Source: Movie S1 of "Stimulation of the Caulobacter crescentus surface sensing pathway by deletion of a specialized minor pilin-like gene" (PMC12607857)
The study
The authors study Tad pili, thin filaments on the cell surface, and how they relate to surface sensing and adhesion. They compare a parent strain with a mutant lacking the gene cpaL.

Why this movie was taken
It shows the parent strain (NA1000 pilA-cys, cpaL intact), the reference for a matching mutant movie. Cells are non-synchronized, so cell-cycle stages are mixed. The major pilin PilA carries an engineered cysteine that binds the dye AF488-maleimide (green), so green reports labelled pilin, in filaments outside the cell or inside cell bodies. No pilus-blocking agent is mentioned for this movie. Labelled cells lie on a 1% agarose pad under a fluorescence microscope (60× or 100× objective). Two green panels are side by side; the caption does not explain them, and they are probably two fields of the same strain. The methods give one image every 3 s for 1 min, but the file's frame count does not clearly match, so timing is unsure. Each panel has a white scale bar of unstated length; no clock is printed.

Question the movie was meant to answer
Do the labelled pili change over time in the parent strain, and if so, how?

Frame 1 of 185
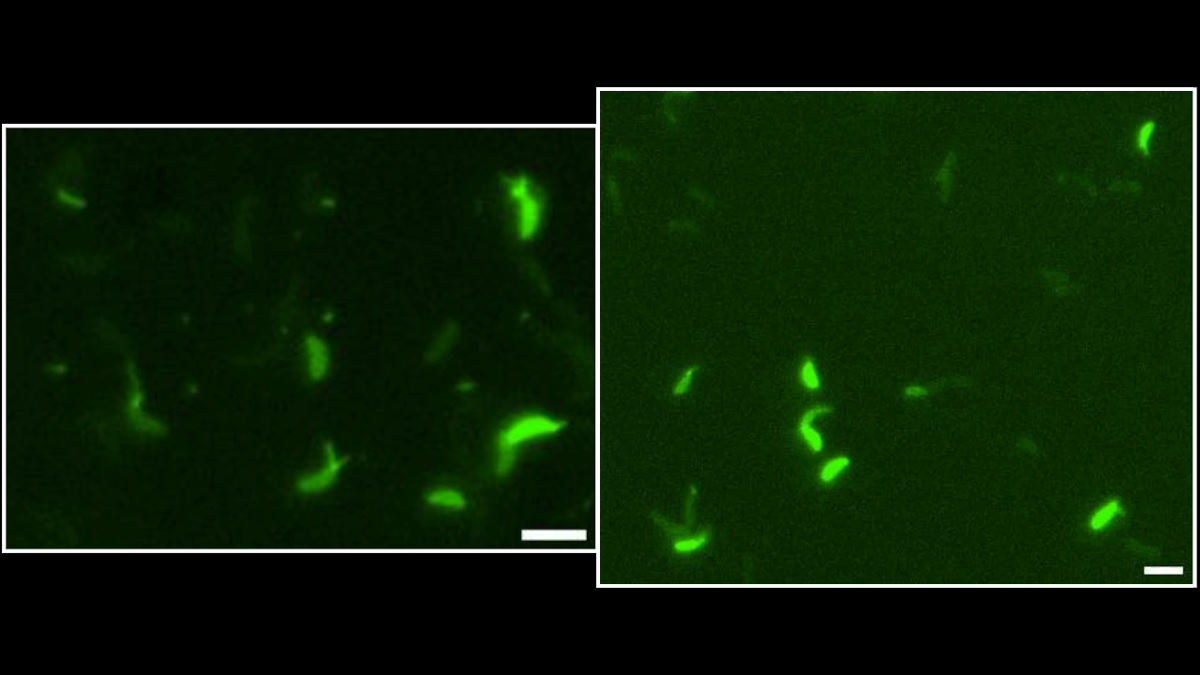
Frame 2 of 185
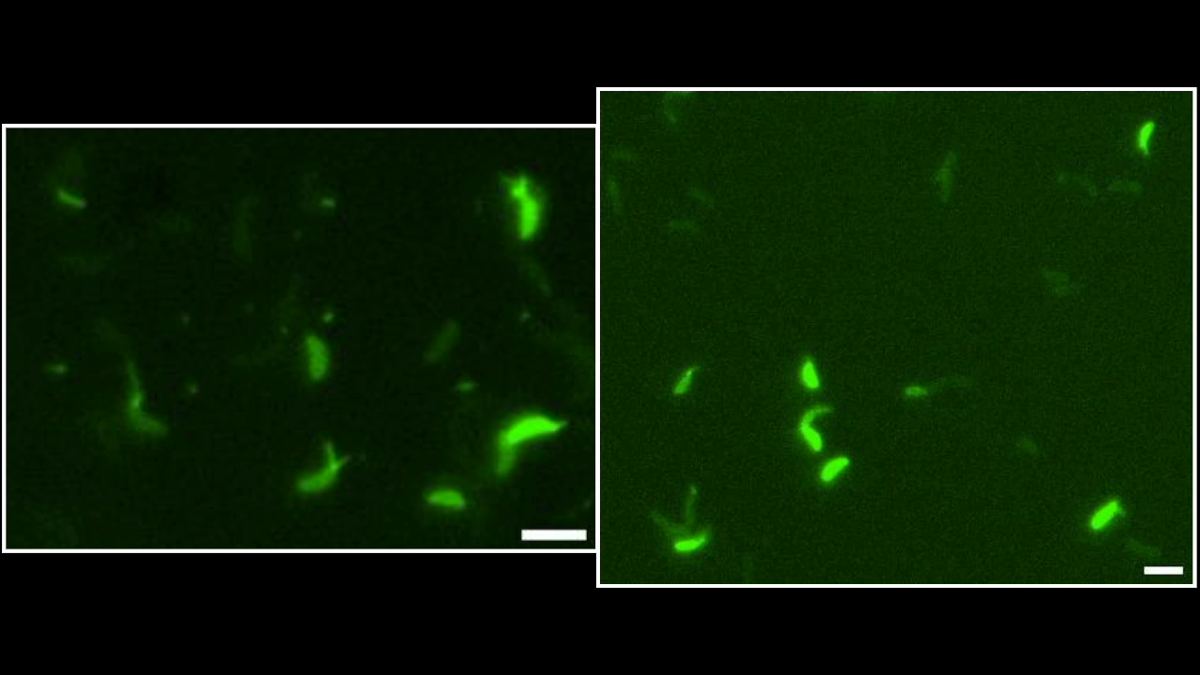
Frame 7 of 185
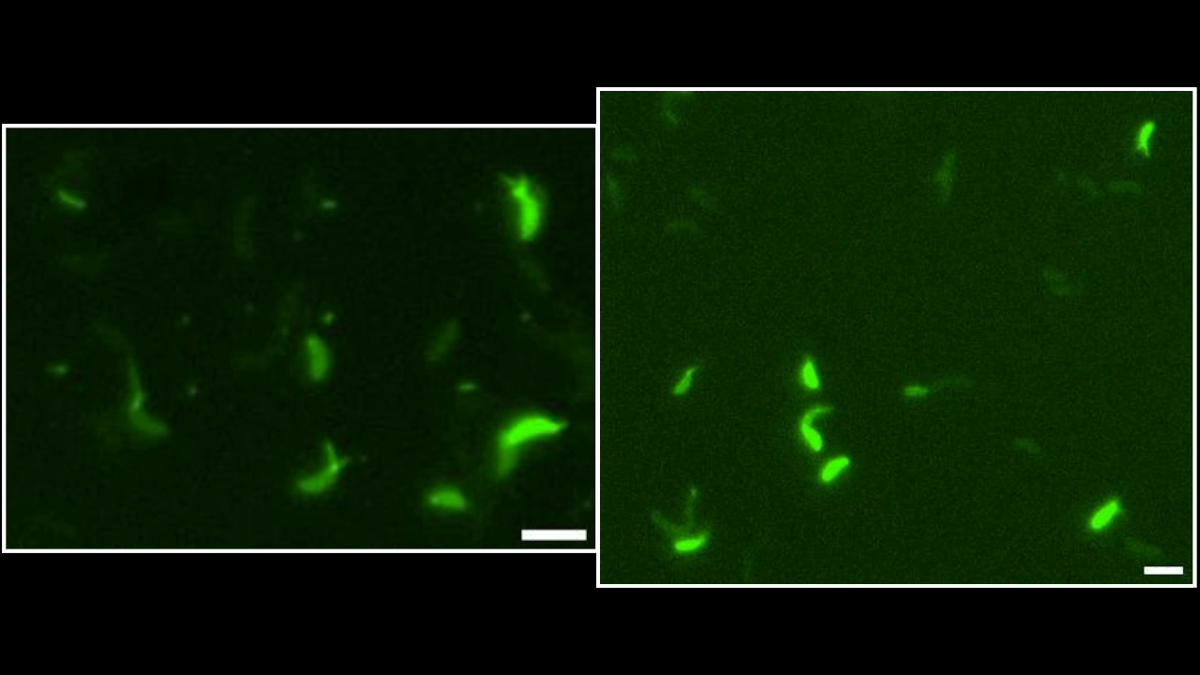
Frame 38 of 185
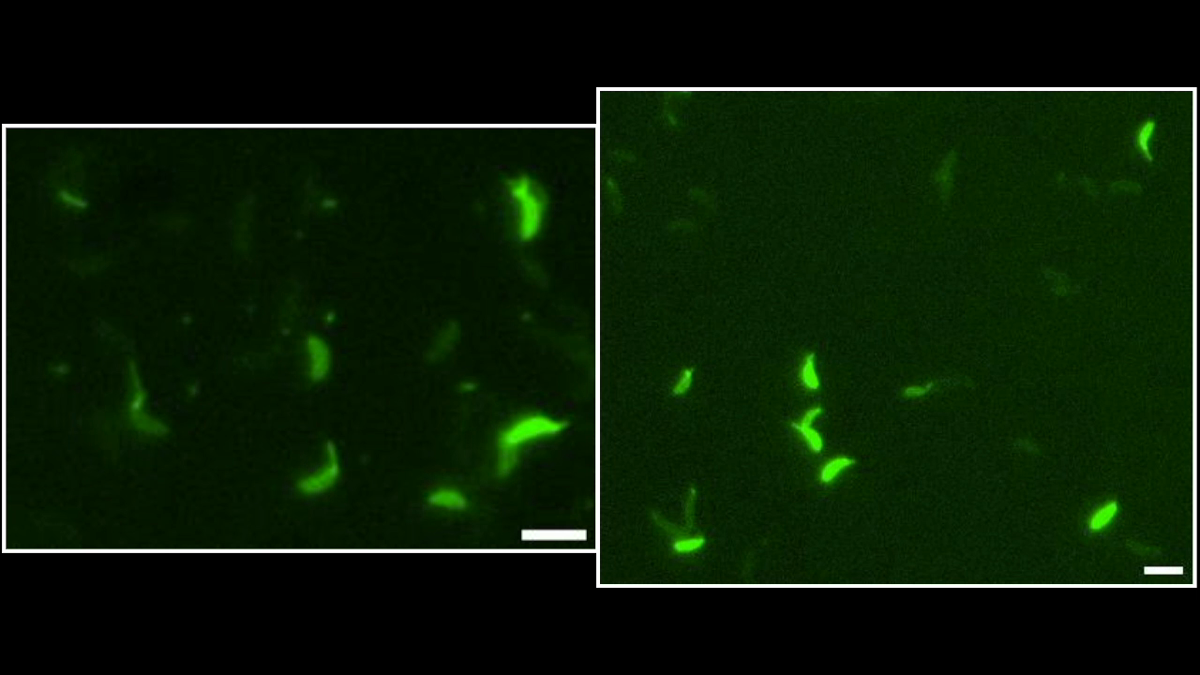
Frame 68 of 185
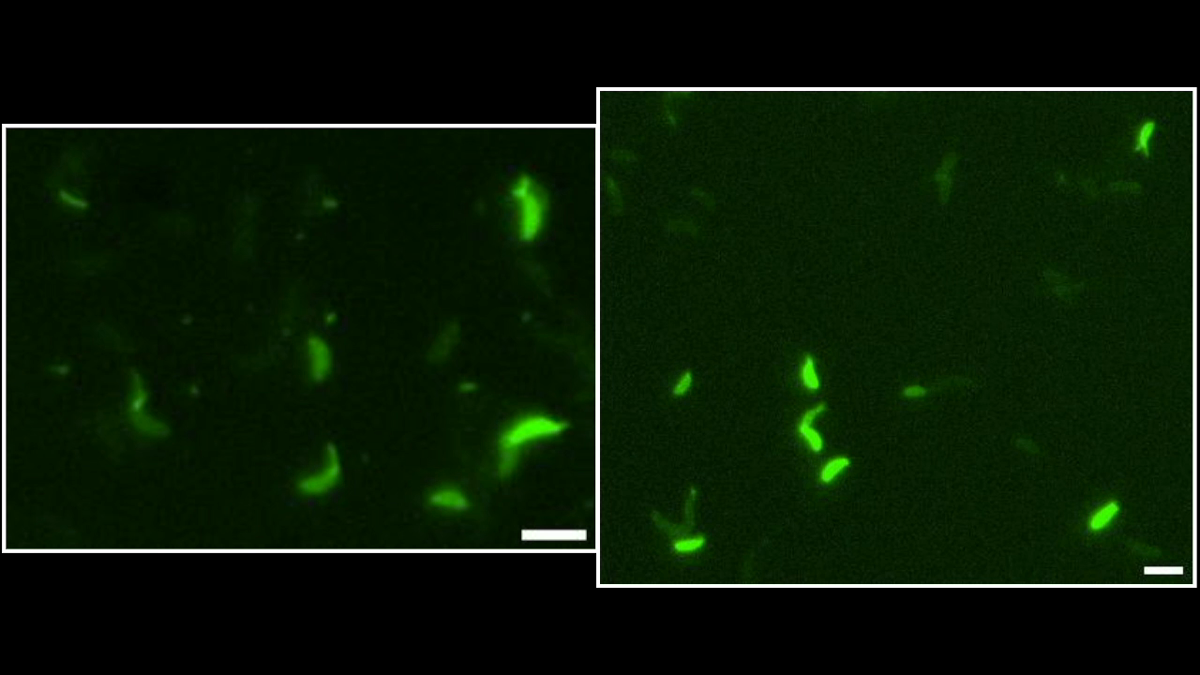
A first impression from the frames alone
One pilus dwells extended for about 30 s and then shortens steadily and slowly, while its partner at the same pole vanishes within seconds. Seen: one prong is lost between about frames 7 and 26. In the kymograph the other keeps a flat tip position until about frame 66, then recedes almost linearly until about frame 121. At six movie frames per image and 3 s per image, that is a dwell of about 33 s and a shortening of about 27 s. The left cell's long filament also shortens slowly over an overlapping period and ends at nearly the same time. Inference: pili in one strain, even at one pole, may occupy two states, a quick cycle and a long pause followed by slow retraction. Tip attachment to agarose, bundling or a different motor state could cause this. The steady slope argues against breakage.

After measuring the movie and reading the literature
Two pili on one pole retract differently
On one Caulobacter cell, two hair-like filaments at the same end were pulled in at different times: the shorter went within about 6 seconds, while the longer stayed out for about 30 seconds and then shortened into the cell, at a somewhat lower speed.

In 1 of 1 cell measured with two resolvable filaments at one pole, the filaments retract at different times. The left field holds 21 true images, matching 3 s for 1 min; after frame 121 it is a frozen copy. The shorter filament is unchanged for at least 9 s, a stub at image 5 and gone by image 6. The longer stays near 1.8 µm, begins to shorten at 28.4±0.8 s and withdraws at 0.053 µm/s. A plateau then ramp beats a straight line (delta BIC 52).

What is missing comes first. Whether such neighbours are independent needs many pairs, and attachment, bundling and motor state cannot be read here. The cause is untested.

For the longer filament, retraction itself is well supported. The body hardly moves, fluorescence per length is roughly constant during shortening, and the body gains about as much signal as the filament loses. This argues against breakage, tilting and bleaching. It rests on one control cell, and the filament's signal also fell about 20% early on while its length was flat, so loss of a strand from a bundle is possible. The tip moved 1.6 µm while the body stayed put, so it was not firmly stuck; drag remains possible. None of these fluorescence tests was done for the shorter filament.

The reader's two-state idea is not supported. The fast partner paused too, and its two steps (0.117 and 0.080 µm/s, lower bounds) barely exceed the slow one's fastest step (0.103). Six retraction events in four parent cells average 0.046 to 0.144 µm/s without an evident gap. Two slow filaments in one field with onsets 10 s apart speak the other way, but six events cannot separate groups from a continuum. The shared end point is an editing effect; one filament still has a stub.

In mutant movie S2, 1 of 2 measured pili extends, dwells about 30 s and retracts; the other retracts from the start. No same-pole pair was seen.

The source paper says only that the movies show a distribution of dynamic behaviours; passages read and Fig. 2 give no rates. The nearest opened paper measures dwell time and retraction rate per pilus in V. cholerae, and Caulobacter Tad pili are known to cycle. The key earlier Caulobacter paper could not be read.

What remains is one clear example, expected if each pilus has its own machine. It illustrates known behaviour and does not establish a mechanism.

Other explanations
Contributor probabilities can overlap.

1. Two discrete motor or dwell states (about 7%). For: A and the left cell agree at 0.048-0.053 µm/s. Against: intermediate speeds and B's own pause. Deciding test, many pili at 0.5 s: cannot be run here.

2. Tip attachment or drag on agarose slows A (about 25% as contributor). For: tip stationary about 28 s on a pad. Against firm attachment: tip moved about 1.6 µm, body no more than about 0.7 px through image 20. Sliding drag is untested.

3. A is a bundle, B a single filament (about 20% as contributor). For: the early 20% signal drop in A at constant length could be a strand leaving, though bleaching and B's overlap also contribute. Against: constant fluorescence per length afterwards. A bundle retracting together is not excluded.

4. Breakage of A (under 2%): against are gradual shortening, signal return and no fragment. Breakage of B (about 5%): one intermediate image only; signal return not tested.

5. Tilting or focus change (about 3% for A): fluorescence per projected length should rise and did not. Not tested for B; no z-stack.

6. Photobleaching moving the threshold (under 2%): smooth, about 20-25% over the minute in the control; gives no hinge and no body gain.

7. Editing artefact: explains only the common end point at frame 121.

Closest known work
Nearest opened: PMC13249403. V. cholerae competence pili with the same dye; dwell time and retraction rate measured and plotted per pilus. Same: dwell then retraction is a routine quantity. Differs: type IVa pilus, other species, no same-pole pair in passages read. What is left as new: one same-pole pair of Tad pili.

PMC12607857 (source, opened): same movie, general statement only.
PMC6581867 (opened): Caulobacter Tad pili cycle repeatedly, inferred from cell movement; step events defined as at least 0.1 µm/s.
PMC13170226 (opened): labelled pili of a hyperpiliated Caulobacter strain extend and retract; no rates in passages read.
PMC6821130 (opened): retraction rates over many V. cholerae pili and motor mutants.
PMC11300603, PMC12019362 (opened): CpaF is the single Tad motor; a CpaF mutation lowers rates.
PMC9815625 (opened): compares a V. cholerae motor with CpaF; no dwell data found.
Ellison 2017, from memory ref. 11, could not be read; it may already report dwell times.

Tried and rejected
A relative-threshold tracker was unstable for B, probably because of the faint spot near x=365 beside its line; fixed-threshold values of a check were used. Whole-field registration failed at image 3, so cells were aligned on their own bodies. The mid-right long filament gave no usable tip. The second bleaching control was too noisy. S2 speeds (0.29, 0.42 µm/s) are not compared with S1: 5 µm bars would make those pili 6-7 µm, beyond Fig. 2D's 4.5 µm maximum. The common end of two slow filaments was rejected: the panel stops and one stub remains. No second same-pole pair was measured, and independence was not tested.

